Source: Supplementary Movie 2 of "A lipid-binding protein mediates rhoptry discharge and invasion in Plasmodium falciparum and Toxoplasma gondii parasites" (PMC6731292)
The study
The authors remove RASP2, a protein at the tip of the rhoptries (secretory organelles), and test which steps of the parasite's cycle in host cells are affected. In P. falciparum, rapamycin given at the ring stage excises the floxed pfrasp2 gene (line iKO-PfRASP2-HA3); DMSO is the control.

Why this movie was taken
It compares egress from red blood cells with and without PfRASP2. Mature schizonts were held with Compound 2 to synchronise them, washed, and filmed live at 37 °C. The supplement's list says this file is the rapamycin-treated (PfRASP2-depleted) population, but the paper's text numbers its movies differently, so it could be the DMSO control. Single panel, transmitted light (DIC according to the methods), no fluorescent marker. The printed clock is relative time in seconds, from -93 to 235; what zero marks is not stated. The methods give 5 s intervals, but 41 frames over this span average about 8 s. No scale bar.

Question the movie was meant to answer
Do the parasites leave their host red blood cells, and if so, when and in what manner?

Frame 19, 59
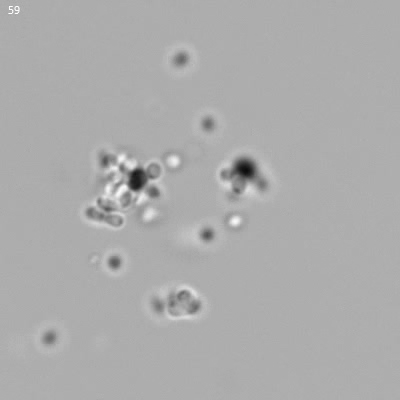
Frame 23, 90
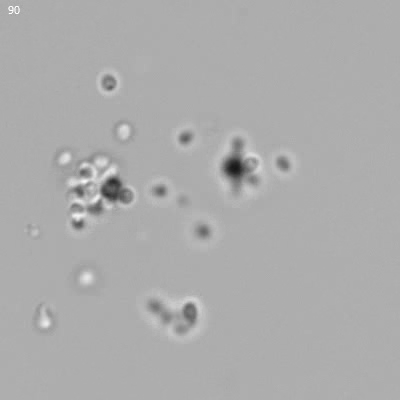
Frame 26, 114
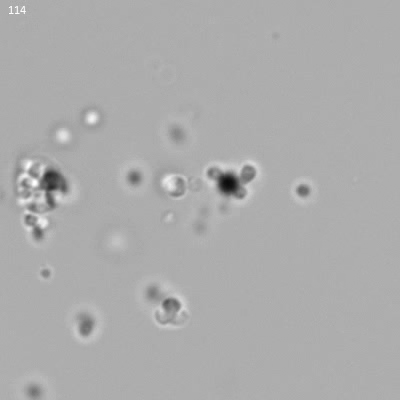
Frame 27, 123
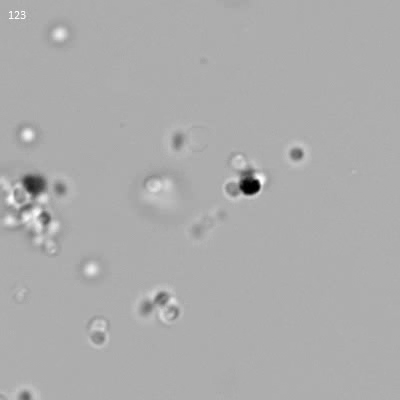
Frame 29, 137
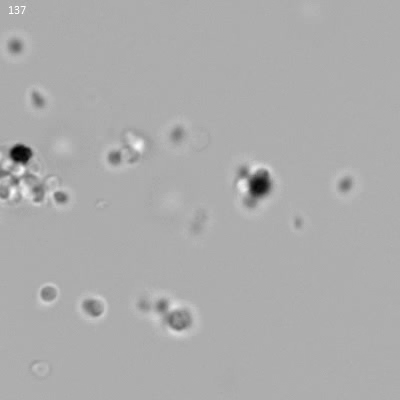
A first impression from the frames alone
A loose rosette of about six merozoites becomes a short tail of small bodies joined to one wider, rounder body. Seen: the group is a rosette of separate merozoites at frame 18. From about frame 29 it is mostly one to three small bodies in line, joined to a wider body that looks two-lobed (frame 30), crescent-shaped (31), three-lobed (34), lobed again (37, 38) and nearly smooth and round (35, 39, 41). The link survives for over a minute of tumbling. Inference: the wide body could be a resealed vesicle with merozoites on it, several merozoites wrapped in one membrane, or daughters that never fully separated and are rounding up together. Overlapping merozoites seen end-on could mimic it, but repeated smooth outlines at about the same width make that less comfortable. The notes mention a rounder body only at the end and do not treat it as a change over time.

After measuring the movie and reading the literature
Stuck malaria merozoites may merge into one sphere
In one clump of malaria parasites released from a red cell, separate parasites give way over about four minutes to one wide body, sometimes lobed and finally smooth and round, with a tail of two or three parasites; whether they really merged is untested.

What cannot be tested comes first. The movie has one focal plane and no membrane or DNA label, so it cannot show whether these parasites share a membrane, and my outline measurement shows no steady rounding.

When malaria parasites burst a red cell, each daughter (merozoite) should be a separate cell. One haemozoin-free group here never disperses; I followed it in every frame from 9 to 41. At frames 11, 12 and 18 it is five or six discrete spheres. From about frame 29 it is a wide body with a tail of two or three merozoite-sized bodies. The wide body is two-lobed at 30, three-lobed at 34, round at 35, lobed at 36-38, and smoothly round at 39-41. The first reader's description is correct.

At 39-41 the body is 21.1-21.3 px wide, against 13-15 px for single merozoites: about three merozoite volumes, what the rosette would hold without its tail. Its interior is dark like a merozoite's. But circularity was already 0.95 at frame 29 and 0.96 at 31, fell to 0.85-0.91, and rose again, so size and outline do not change steadily after frame 29.

Isolated round objects above 17.5 px make up 0 of 28 detections before frame 31 and 5 of 12 afterwards, from three objects; the detector misses bodies merged with a tail. A doublet loses its waist at 39-41, but could be end-on. The third object's merging was not seen.

The best account, at about 45%, is that several daughters had not fully separated and behave as one deformable body. A different pair joined by a drawn-out bridge at frames 19-21 makes incomplete separation plausible. Stacked separate merozoites (about 30%) remain a serious rival: the outline alternates, and the tail always points the same way, so few viewing angles were sampled. Three consecutive sharp, unnotched outlines speak against it.

The phenomenon repeats in 0 of 1 comparable movies. MOESM7 has heart-shaped joined pairs but no large sphere, and ends earlier after egress. MOESM5 is the Toxoplasma animation, so the supplement list is misordered and this file may be the control; no RASP2 effect can be claimed.

The paper says merozoites 'egressed normally' and plots egress counts; keyword reading of the supplements found nothing. Conjoined merozoites are known from actin-1 (nearest), MOP (30), CINCH (29, 31) and formin-2 (37) mutants, and at low rates in controls. Only the later smooth round outline is possibly new. A DNA dye with an MSP1 label and z-stacks, filmed ten minutes after egress, would decide.

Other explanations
1. Separate merozoites stacked and seen along an unfavourable axis: about 30%. For: alternation of round and lobed outlines; no time trend in circularity; the tail keeps pointing left, so viewing angles are poorly sampled; a known doublet seen nearly end-on (frame 29) resembles one body. Against: at 39-41 the rim is sharp and continuous with no notches at about 21 px.

2. Fusion of fully separate merozoites after release: about 10%. For: discrete spheres at frames 11, 12, 18. Against: no precedent found; not seen among free merozoites in contact.

3. Resealed host or vacuole vesicle carrying or enclosing merozoites: about 12%. For: pale ghosts are present. Against: the body looks as dense as a merozoite and was lobed. The ghost comparison is visual only.

4. Swelling of one dying merozoite: about 3%. Against: two- and three-lobed shapes.

RASP2 cause: untestable. The file's treatment is uncertain: MOESM5 is the animation that the text calls Movie 1, so the supplement list is misordered and this file could be the DMSO control (inference).

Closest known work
Nearest: PMC5557482 (opened), PfACT1 knock-out. Same: video of egress after PKG-inhibitor wash-out; merozoites stay conjoined, with nuclei inside one contiguous MSP1 membrane; conjoined in <10% of DMSO controls. Differs: no change of shape over time in the passages read.

PMC4853479 (opened), PfMOP: clusters and free merozoites partially attached to each other on live video; 1 of 9 control events aberrant. No rounding in passages read.

PMC6522492 (opened), PfCINCH: conjoined daughters of varied size by DIC; 5 of 25 control events aberrant; large multinucleate merozoites formed before egress.

PMC6688858 (opened), Formin-2: conjoined merozoites after egress, also in DMSO at a lower rate.

Left as new: only the possible later step, joined merozoites taking on one smooth round outline minutes after egress. These papers were read by passage; their figures and movies were not watched.

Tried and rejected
- Progressive rounding over frames 29-41: looked for, not found; circularity 0.95-0.96 at 29, 31, 35, 39-41 and 0.85-0.91 at 33, 34, 36-38.
- Continuous area curve: rejected, since the threshold merges body and tail or breaks up and the trace failed at 32 and 38.
- Doublet: waisted, or two bodies, in most of frames 24-38; no waist at 39; single at 40-41. Its 18.4 px or 16.8 px is 1.3-2.2 merozoite volumes depending on edge and reference, and frame 41 is slightly out of focus. Not decisive. Its origin from this group was not shown.
- 19.4 px sphere at frame 38: from a trio already seen as three round bodies at 28-30; merging not seen.
- Ring in the left cluster (32-38): hidden by neighbours.
- RASP2 effect: untestable.
- No scale bar, so only ratios are used.

